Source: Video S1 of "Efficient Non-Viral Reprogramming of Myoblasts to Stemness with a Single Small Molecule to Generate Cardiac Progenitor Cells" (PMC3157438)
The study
The authors treat skeletal myoblasts from young male Oct3/4-GFP transgenic mice with RG108, a small-molecule DNA methyltransferase inhibitor, without viral vectors. They pick and expand GFP-positive colonies, which they call SiPS, and test their properties, including what they become in differentiation culture and after injection into infarcted mouse hearts.

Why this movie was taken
It belongs to the in vitro differentiation tests. SiPS were taken off feeder cells, kept in suspension for 3 days to form aggregates (embryoid bodies, EBs), then plated on gelatin-coated dishes. The caption says the EBs had 5 days in differentiation medium without LIF; whether this includes the suspension days is unclear. Single greyscale panel, apparently transmitted light, with no fluorescent marker shown. No scale bar, clock or frame interval is given. Many frames are repeats (about 298 distinct of 2296). The arrow in the first frame is a computer mouse pointer, not a label.

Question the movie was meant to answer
How do the cells in this culture behave over time, and does any behaviour differ across the field?

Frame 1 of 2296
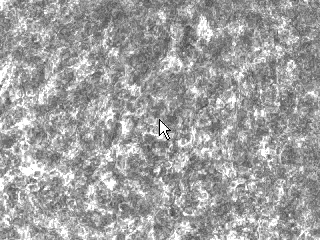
The culture is an outgrowth from embryoid bodies made of SiPS, the Oct3/4-GFP-positive cells derived from skeletal myoblasts treated with RG108. By inhibiting DNA methyltransferase, RG108 should let methylation be lost as cells divide, which may reopen silenced pluripotency genes. In mouse pluripotent cells generally, LIF sustains self-renewal through STAT3. Once LIF and feeders are removed and the cells aggregate, local signals such as BMP, Wnt and Nodal drive them into mixed germ-layer derivatives, and plated aggregates attach to gelatin and spread.

The movie tests whether any of these cells have gained a visible function. Cardiomyocytes would be the telling case: they can fire spontaneously, each action potential releasing calcium that drives sarcomere shortening, and gap junctions would make a patch contract together. Because the source cells were myoblasts, twitching skeletal myotubes are an alternative, though they usually contract less regularly.

At this moment the cells form a dense, apparently multilayered sheet that fills the field, with no bare substrate. Without a label, the bright and dark mottling probably reflects refraction through crowded, overlapping cells; individual borders, nuclei and striations cannot be resolved. Nothing here identifies a lineage, and one still frame cannot show whether any region is contracting.

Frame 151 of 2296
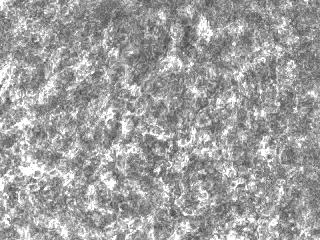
Much of the sheet contracts and relaxes twice in this interval, so some of these cells have working contractile machinery and fire without a visible stimulus. The cells suddenly shift together near frame 49 and again near 117. They have largely recovered by 57 and 125, and they lie quiet in between and through 151. Cells above and below a strip right of centre are drawn toward one another, and tissue there shrinks by roughly 4% in area. Left-hand cells travel inward too, while the far right edge moves only about a third as far. Converging motion of this kind argues against a stage shift or refocusing and points to force made within the sheet.

Underneath, an action potential probably triggers calcium release, and myosin pulls on actin. As calcium is pumped back into the sarcoplasmic reticulum, the tissue recoils elastically. The return to the same pattern rules out migration. Some of the moving cells may be passive, tugged through adhesions to contracting neighbours.

A broad patch moving as a unit fits electrically coupled cardiomyocytes better than a single twitching myotube, though a group of myotubes remains possible. Two beats about 68 movie frames apart cannot establish rhythm, and without a frame interval their rate is unknown.

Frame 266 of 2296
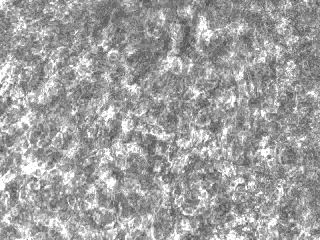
The same sheet beats twice more, so the contraction recurs and looks spontaneous. Its cells are displaced at frames 189 to 197, back in their resting arrangement by 205, and still through 249. The arrangement near 196 closely matches that near 117, as expected if the same cells pull on the same attachments each time.

The second beat shows that the regions do not move in step. At 257 cells right of centre have covered about two-thirds of their usual travel, while left-hand cells have covered about a quarter. By 266 this has reversed: the right-of-centre cells have mostly relaxed, and the left-hand cells are still about three-quarters displaced. The left side therefore contracts or is pulled a little later and recovers later.

The four beats so far come roughly 70 movie frames apart, although repeated frames make that timing approximate. Brief contraction after long rest suggests a pacemaker: in immature cardiomyocytes, funny current and calcium cycling slowly depolarize the membrane to threshold, and gap junctions spread the spike. That probably happens here. The near-regular spacing strengthens the cardiac reading, but four beats cannot exclude spontaneously twitching myotubes.

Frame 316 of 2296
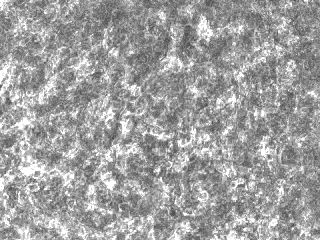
The beating tissue finishes the relaxation left open at frame 266 and then stays at rest. By frame 274 the cells are back in their sharper resting arrangement, and they hold it through frame 316. Recovery within about eight movie frames, then at least forty quiet ones, makes this a short twitch with a long pause, not sustained contracture. Calcium pumps and sodium-calcium exchange are probably clearing the cytosol, so that myosin lets go and stretched adhesions pull the sheet back. During the pause, pacemaker cells would be drifting back toward threshold, which transmitted light cannot show. No beat before 316 fits the earlier spacing.

The last cells to settle are those on the left and lower left, which were still displaced at 266 when the right-of-centre cells had mostly relaxed. They may contract later, or may be passively pulled by neighbours and recoil slowly. The cell type remains unproven.

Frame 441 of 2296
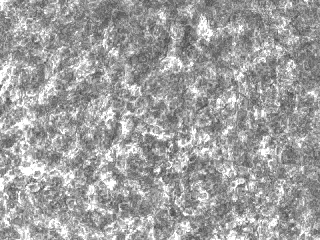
The sheet fires twice and returns to the same resting arrangement each time, so contraction repeats without visible fatigue, remodelling or lasting strain. Its cells are displaced at frames 329 to 337 and back by 345. They stay quiet through 389, are strongly displaced at 405, and have largely recovered by 413 to 417, holding still through 441. The two beats begin about 74 movie frames apart, close to the earlier spacing, which fits a steady pacemaker.

The onset is uneven. At 397 cells right of centre and in the lower centre have begun to move while those on the left hold their resting pattern, and by 405 the whole sheet is involved, including the left. The earlier beat fits this order: right-of-centre cells are at full travel at 329 when left-hand cells are about halfway, and by 337 the left-hand cells are the more displaced. Excitation may start right of centre and pass through gap junctions, or those cells may simply shorten first and pull on the rest. Elastic recoil from firm adhesions probably restores the resting pattern. Rhythm and coordination favour cardiomyocytes, but coupled myotubes are not excluded.

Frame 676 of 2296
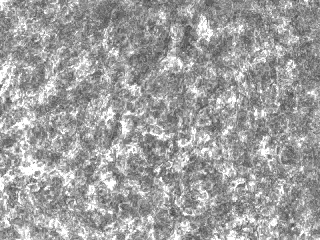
The tissue beats three times and recovers to the same resting arrangement after each, so whatever paces it is still working on schedule. Contractions come at frames 465 to 473, 549 to 553 and 617 to 625, and the cells lie at rest in between and from 633 through 676. Starts are roughly 65 to 80 movie frames apart, averaging near 72, with repeated frames blurring single intervals.

Onset is again uneven. At 465 and 617 cells right of centre and in the lower centre are moving, while most on the left keep their resting pattern. By 473 and 621 the left-hand cells are the more displaced. The two early-moving groups travel toward each other, and the strip between them, right of centre, shrinks first. They therefore look like opposite sides of one contracting zone, not two separate lead sites. A repeatable lead region suits a pacemaker driving coupled cardiomyocytes, but motion alone cannot prove electrical spread or cell identity.

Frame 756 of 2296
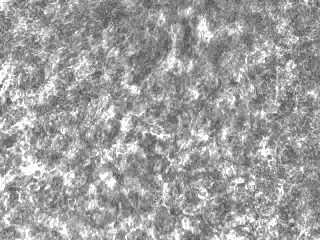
The tissue beats at frame 689 and has begun another beat by 756. Its cells are displaced at 689, back at rest by 703, still through 743, then moving again at 756. The starts lie about 67 to 72 movie frames apart, close to the earlier 70 or so given the coarse sampling and repeated frames. The tissue therefore spends most of each cycle relaxed, probably while a pacemaker drifts toward threshold and calcium stores refill.

The two contracted arrangements differ because they catch different phases. At 689 the left and lower-left cells are near their full travel. At 756 cells right of centre have moved about two-thirds of the way, while the left-hand cells, including a curved group left of centre, are still close to their resting shape. This repeats the right-side lead. At 689 the far right edge moves least, about a quarter as far as the lower left, and shows no net shrinkage, so little force is generated there. Regularity further favours coupled cardiomyocytes, without proving identity.

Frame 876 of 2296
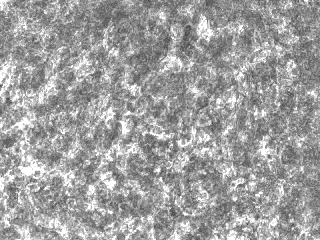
The tissue finishes the beat in progress at frame 756, then rests and completes another, with activity again starting right of centre. After the earlier beat its cells are back by about 769. They rest from 806 to 823. At 832 a patch right of centre and cells in the lower centre have moved while cells to the left keep their resting arrangement. By 841 the whole sheet is displaced, and the left-hand cells are then nearer their full travel than the right. Most are back by 850, and the sheet is quiet through 876.

The order matches 397, 465 and 617, which makes a fixed lead region more likely. Pacemaker-like cells there probably fire first and excite their neighbours through gap junctions, though early shortening that pulls on the rest would look similar.

The onsets at 397, 615 and 832 lie 218 and 217 movie frames apart, or three cycles of about 72 each. The wait after the beat at 756 was longer, about 80, so single intervals vary; coarse sampling and repeated frames may explain part of this.

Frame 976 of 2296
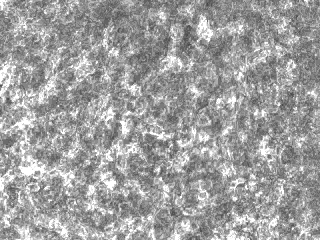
The tissue completes another beat and is just starting the next. Its cells rest at frame 906 or just before. By about 909 to 913 those right of centre and in the lower centre are displaced while the left-hand cells are still near rest. By 917 the left-hand cells are close to full travel and the right has begun to relax, so the contraction passes leftward. The sheet is almost back by 923 and holds still through 967. Calcium removal and elastic recoil probably account for this quick recovery.

At 976 the ring-like cluster in the lower centre and, more weakly, cells right of centre have begun to shift again while those on the left hold their resting arrangement. The lower-centre cells move toward the right-of-centre tissue, so they may be drawn in by one shrinking zone between them and need not be a second pacemaker. Fast conduction from one pacemaker, two early sites or mechanical pull could each explain the order.

The onsets at 832 and 976 lie 144 movie frames apart, two cycles of 72. The steady average favours coupled cardiomyocytes, without excluding myotubes.

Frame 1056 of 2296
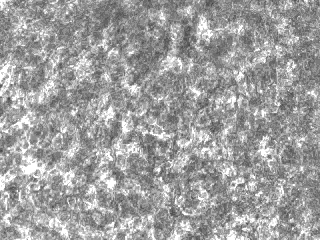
The beat starting at frame 976 sweeps through the whole sheet, with the left-hand cells recovering last, and then the tissue rests and fires again. Those left-hand cells were still in their resting arrangement at 976, when the lower-centre and right-of-centre cells had already begun to shift. By 985 every region except the far right is strongly displaced, and by 989 the left and lower-left cells remain displaced while central and right-hand cells look close to rest. All are quiet from 1003 through 1043. At 1056 the left and lower left are about half displaced and the right of centre is nearly relaxed, a late phase whose peak fell while the picture stood still.

This lag within one beat strengthens the idea that activity sweeps toward the left, probably as gap junctions pass excitation along. The left-hand tissue also shrinks, by about 2% at its peak. If it were only dragged toward the right it should tend to stretch, so it probably shortens actively, though slow recoil could still prolong its return.

The 80 frames from 976 to 1056 compare an early phase with a late one, so they fit a cycle near 72. Steady, spreading beats favour coupled cardiomyocytes without proving identity.

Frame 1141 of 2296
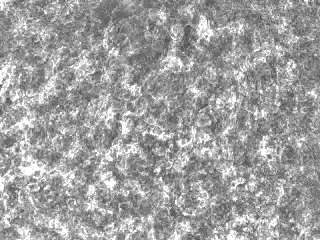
The tissue relaxes, rests and beats once more, with the same cells pulled into nearly the same arrangement each time. The sheet is displaced at frame 1056, back at rest by 1061 to 1070 and still through 1113. It moves again at 1125 and has recovered by 1141. In the lower left, a small ring of cells takes on a similar shape at 1056 and again near 1127 to 1129 and loses it in between, so this looks like one repeated motion, not drift.

The order within this beat repeats. At 1125 cells right of centre have covered about two-thirds of their travel and left-hand cells less than half, while from 1129 to 1137 the left-hand cells are the more displaced. Because 1056 and about 1129 catch a similar late phase, their spacing of 71 to 73 frames is a fair measure of one cycle. Rest fills at least 43 of those frames, consistent with slow pacemaker depolarization between brief calcium-driven contractions, although neither is visible here. The cells' identity is still unproven.

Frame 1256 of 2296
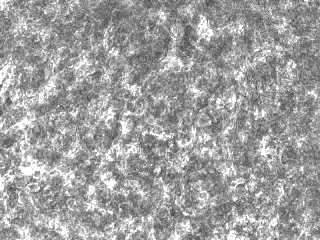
The tissue fires once and then rests, with activity again starting right of centre. Its cells are at rest near frame 1181. By 1195 or just before, those right of centre and in the lower centre have begun to shift, while the left-hand cells hold their resting pattern. From 1197 to 1203 the whole sheet except the far right is displaced, including the lower left. The cells are back by 1212 and stay still through 1256.

This order has now recurred in most of the beats caught early, so a fixed lead region is well supported. Pacemaker-like cells there probably excite their neighbours through gap junctions. Mechanical pull remains possible, and in human cardiomyocyte sheets the order of contraction does not always follow the order of excitation (PMC7511828).

The onsets at 397 and 1195 span 798 movie frames and 11 beats, or a cycle of 72 to 73. With no visible slowing and no loss of travel, pacing and calcium handling appear stable, which favours cardiomyocytes over irregularly twitching myotubes without proving identity.

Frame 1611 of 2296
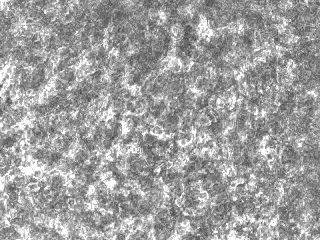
The tissue beats five times in this stretch and returns to the same resting arrangement after each. Contractions come at frames 1265 to 1273, 1333 to 1341, 1389 to 1405 and 1473 to 1481, and a fifth begins at 1541. At 1541 cells right of centre and the ring-like cluster in the lower centre are slightly displaced while left-hand cells hold their resting pattern. The same picture then stands still to about 1552, and all are at rest from 1553 through 1611, so this beat's peak probably fell during the hold. At 1389 the right-of-centre cells again lead and at 1397 the left-hand cells are the more displaced.

From 1195 to 1541 is 346 movie frames and five cycles, about 69 each. Single intervals vary: about 58 frames separate the starts near 1327 and 1385, and about 80 separate the next pair. An early beat is possible, but a standing picture can hide up to about 12 frames, so uneven repetition could produce much of this. Travel is as large at 1473 as at 1197, and the match between 1256 and 1611 argues against accumulated strain; cell identity remains unproven.

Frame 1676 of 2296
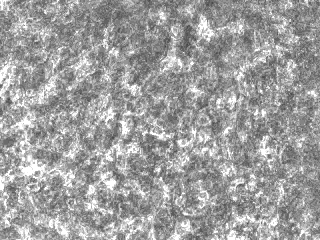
The tissue completes another beat and is just starting the next. Its cells rest at frame 1611. At 1617 those right of centre and in the lower centre have covered much of their travel while left-hand cells have barely moved. By 1622 the order has reversed: the left and lower-left cells are displaced and change shape, while the right of centre is already relaxing. By 1633 nearly all have recovered, and the left-hand cells then hold the same arrangement through 1676. Relaxation within about eleven movie frames suggests that calcium is still cleared promptly and that intact adhesions let the sheet recoil.

The 81 frames from 1541 to 1622, like the 80 from 976 to 1056, run from an early phase to a later one. This supports my reading of 1541 as an onset. At 1676 subtle changes appear above and right of centre and in the lower centre. If this is another onset on that side, it comes 135 frames after 1541, or two cycles of about 68. That would fit slightly faster pacing, but the change is small and repeated frames blur the timing. Cardiomyocytes remain the likelier source, without proof.

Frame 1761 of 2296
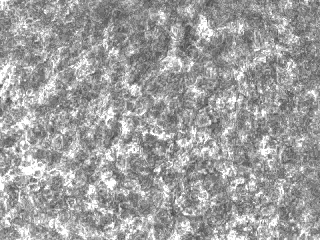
The tissue finishes the beat that had just begun at frame 1676 and then beats once more, with the left-hand cells recovering last both times. Those cells still held their resting arrangement at 1676. By 1681 to 1685 the whole sheet except the far right is displaced, and by 1690 the lower-left cells remain clearly displaced while the centre looks closer to rest. All are back by 1704. This repeats the 976 to 989 sequence with almost the same lag, so it supports 1676 as a real onset and makes a delayed left side a recurring feature. Gap-junction conduction from a right-of-centre pacemaker would explain it, although slow recoil of dragged cells still could.

The sheet stays quiet through 1747. At 1757 the left and lower left are more than half displaced and the right of centre is mostly relaxed, which is the late phase of another beat. Its peak fell just before, while the picture changed little. By 1761 the tissue is almost at rest. The starts lie about 71 movie frames apart. Recovery still looks complete, and the cells' identity remains unproven.

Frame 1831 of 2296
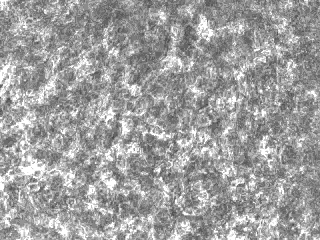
The tissue rests and then beats once more, from an onset right of centre to the whole sheet. The last beat was already over at frame 1761, and the sheet is still from then through 1808. At 1813 cells right of centre and in the lower centre have begun to move while the left keeps its resting arrangement. At 1819 cells across the centre, the upper field and the lower left are strongly displaced, and the left-hand cells are near their full travel; only the far right edge stays close to rest. By 1831 nearly all are back. Prompt calcium removal and elastic recoil probably still end each twitch.

From 1622 to 1819 is 197 movie frames, or three cycles of about 66, somewhat shorter than the earlier 72. The pacemaker may have sped up slightly, but repeated frames could account for this. Regular, coordinated beating still favours cardiomyocytes without proving identity.

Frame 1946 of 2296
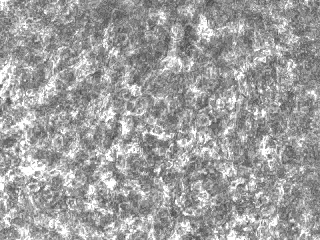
The tissue completes one beat, and the left-hand cells again join late. The sheet is at rest at frame 1885. By 1893 cells right of centre, in the upper field and in the lower centre are displaced, while most lower-left cells keep their resting outlines. Those cells have changed shape by 1902, when the right of centre is already relaxing, and the whole sheet is back by 1911 and quiet through 1946. Here the left-hand cells can be followed from rest through displacement to recovery in one beat, which supports a real delay, probably gap-junction conduction from a right-of-centre pacemaker. Late mechanical drag could still produce the same order.

The early phases caught at 1813 and 1889 to 1893 lie about 76 movie frames apart, and those at 1676 and 1893 span three cycles of 71 or so. My suggestion of a sustained speed-up therefore looks wrong; the shorter intervals probably reflect beat-to-beat variation or uneven frame repetition. Cardiomyocytes remain favoured, without proof.

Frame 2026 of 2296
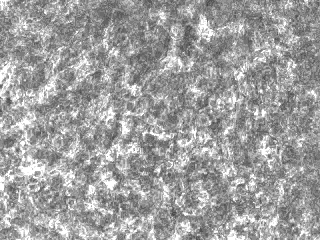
The tissue fires once, relaxes and then stays quiet, and this cycle comes slightly early. From frame 1953 to 1957 cells right of centre and in the lower centre have begun to move while the left holds its resting pattern. By 1961, or just before, cells across the centre, the upper field and the left are all displaced. By 1973 most are nearly back, although lower-left detail still looks slightly altered. The resting arrangement is regained by 1986 and held through 2026. The order repeats that of the earlier beats caught from their start.

At 1893 the beat was already somewhat further along than at 1953, so the interval between these two starts is about 66 movie frames. The next wait is already 67 frames from 1959 with no new beat. Small variation in pacemaker drift is possible, but unevenly repeated frames could create it. Complete recovery again suggests prompt calcium removal and elastic recoil. Coupled cardiomyocytes remain favoured, without proof.

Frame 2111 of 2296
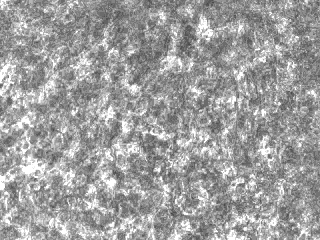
The tissue beats twice, and the long wait noted at frame 2026 ends with an ordinary contraction. At 2037 the whole sheet except the far right is displaced, and the left-hand cells are at full travel. By 2040 or just after, the centre and right look closer to rest while the lower left remains displaced. The sheet is almost back by 2054 and at rest from 2069 through 2097. By 2111 the left and lower left are displaced again. A small cluster there opens into the same ring-like shape in both beats and closes in between, so the same attachments are probably loaded each time.

Both 2040 and 2111 are late phases, as at 989 and 1690, consistent with delayed leftward conduction or slower recoil. The second peak fell while the picture stood still after 2097, so neither onset was caught. The matching phases lie 71 movie frames apart. From 1902, when the lower-left cells were also displaced, to 2040 is 138 frames, or two cycles of about 69, so the early beat near 1959 did not shift the average rate. Recovery from the second beat is not yet seen; coupled cardiomyocytes remain favoured, without proof.

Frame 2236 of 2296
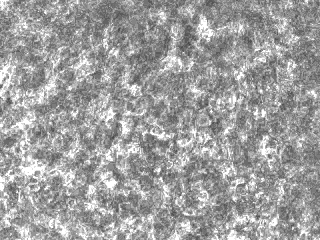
The tissue recovers from the beat left open at frame 2111, beats once more and then rests. Its cells are in their resting arrangement by 2117 and at 2166. At 2175 those right of centre and in the upper field are strongly displaced and the lower-central ring-like cluster is distorted, while left-hand cells have covered only about half their usual travel. Nearly all are back by 2183 to 2185, and they hold still through 2236. A short twitch followed by about 50 quiet frames again suggests prompt calcium removal, elastic recoil and slow pacemaker recovery. The first movement was not caught, but full travel right of centre with the left half way fits the same leftward order.

Between 1893 and 2175 every beat was seen (1959, 2040 and 2111). Those four cycles span about 280 movie frames, about 70 each. Individual intervals vary, but the average rate holds, as expected from one dominant pacemaker with some jitter or uneven frame repetition. That still favours coupled cardiomyocytes, without proving identity.

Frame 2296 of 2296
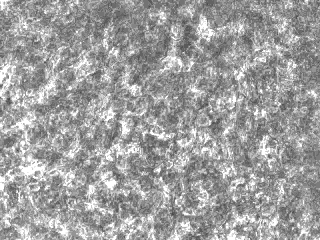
The tissue beats one last time and ends the movie at rest, still excitable and still recovering fully. At frame 2245 cells right of centre have covered most of their travel while left-hand cells have covered about a quarter. By 2249 this has reversed, with the left and lower left displaced and the right of centre mostly relaxed, so the final beat shows the same leftward order. All are back by 2257 and stay still through 2296, so calcium is probably still cleared promptly, letting the sheet recoil elastically.

The beat starts about 72 movie frames after the one before. From the first beat near 49, 31 cycles span about 2196 frames, 71 each, so the average rate barely changed despite jitter. Across the field, tissue right of centre and in the lower centre leads, the left and lower left follow, and the far right edge moves least. One dominant pacemaker driving coupled cardiomyocytes explains this best, but excluding myotubes would need cardiac markers or electrical recordings.

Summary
Some cells in this SiPS outgrowth are excitable and contract spontaneously. A pacemaker probably drifts to threshold and fires, and calcium release lets myosin shorten the cells while neighbours are excited through gap junctions or pulled through adhesions. Calcium removal then allows elastic recoil. Only the motion is visible; the rest is inferred.

The sheet beats 32 times, from near frame 49 to near 2245, averaging 71 movie frames apart, with no sustained change in rate. A beat lasts roughly 15 to 25 frames, so the tissue is relaxed for most of each cycle. At the peak, tissue right of centre shrinks by about 4% in area and the left by about 2%. Travel is as large late in the movie (1681, 2173) as early (117), and resting arrangements match closely throughout, without visible fatigue, migration or contracture. Real rate is unknown, and pictures stand still for up to about 12 frames, which hides some peaks (near 1050, 1545 and 2100).

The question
The cells contract rhythmically as a coordinated sheet, and behaviour does differ across the field. The movie answers the first part clearly: rest, displacement and recovery show at 806 to 850, 1181 to 1212 and 1885 to 1911, and every expected beat can be found. It answers the second part for motion but not for cause. Cells right of centre and in the lower centre move first (397, 465, 832, 909, 1813, 1953), the left and lower left follow and relax last (266, 473, 989, 1397, 1690, 2249), and the far right edge moves least. Coupled cardiomyocytes are the best explanation, but coupled myotubes are not excluded: pluripotent cultures can also form spontaneously contracting myotubes (PMC4672046), and some muscle-derived stem cells form beating cardiac tissue (PMC11942180). This movie cannot establish lineage.

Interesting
Activity repeatedly starts right of centre and reaches the left later. The early lower-centre movement is probably the opposite side of the same contracting zone, because the two groups travel toward each other and the tissue between them shrinks. The left then shrinks too, and holds its contraction after the right has largely let go, which suggests it shortens itself and is not only dragged. I am fairly sure of the order but less sure of the cause: the lag is less than one distinct picture, and in human cardiomyocyte sheets contraction order need not follow excitation order (PMC7511828). Fast calcium or voltage imaging, with a gap-junction blocker, would separate conduction from mechanical drag.

Short and long intervals sometimes pair up, most clearly about 58 then 81 frames between the starts near 1327, 1385 and 1466. An early beat is possible, but the tendency to alternate is no stronger than uneven sampling of a steady beat would give, so there is no good evidence of a compensatory pause. Timestamped recording with electrodes would decide.

The far right edge moves only about a quarter to a third as far as the rest and shows no net shrinkage. Those cells may be non-contractile derivatives, uncoupled, or simply better anchored. I am fairly sure of the difference, not of its reason. Calcium imaging followed by staining the same field for cardiac troponin T, connexin 43 and skeletal myosin would test this.

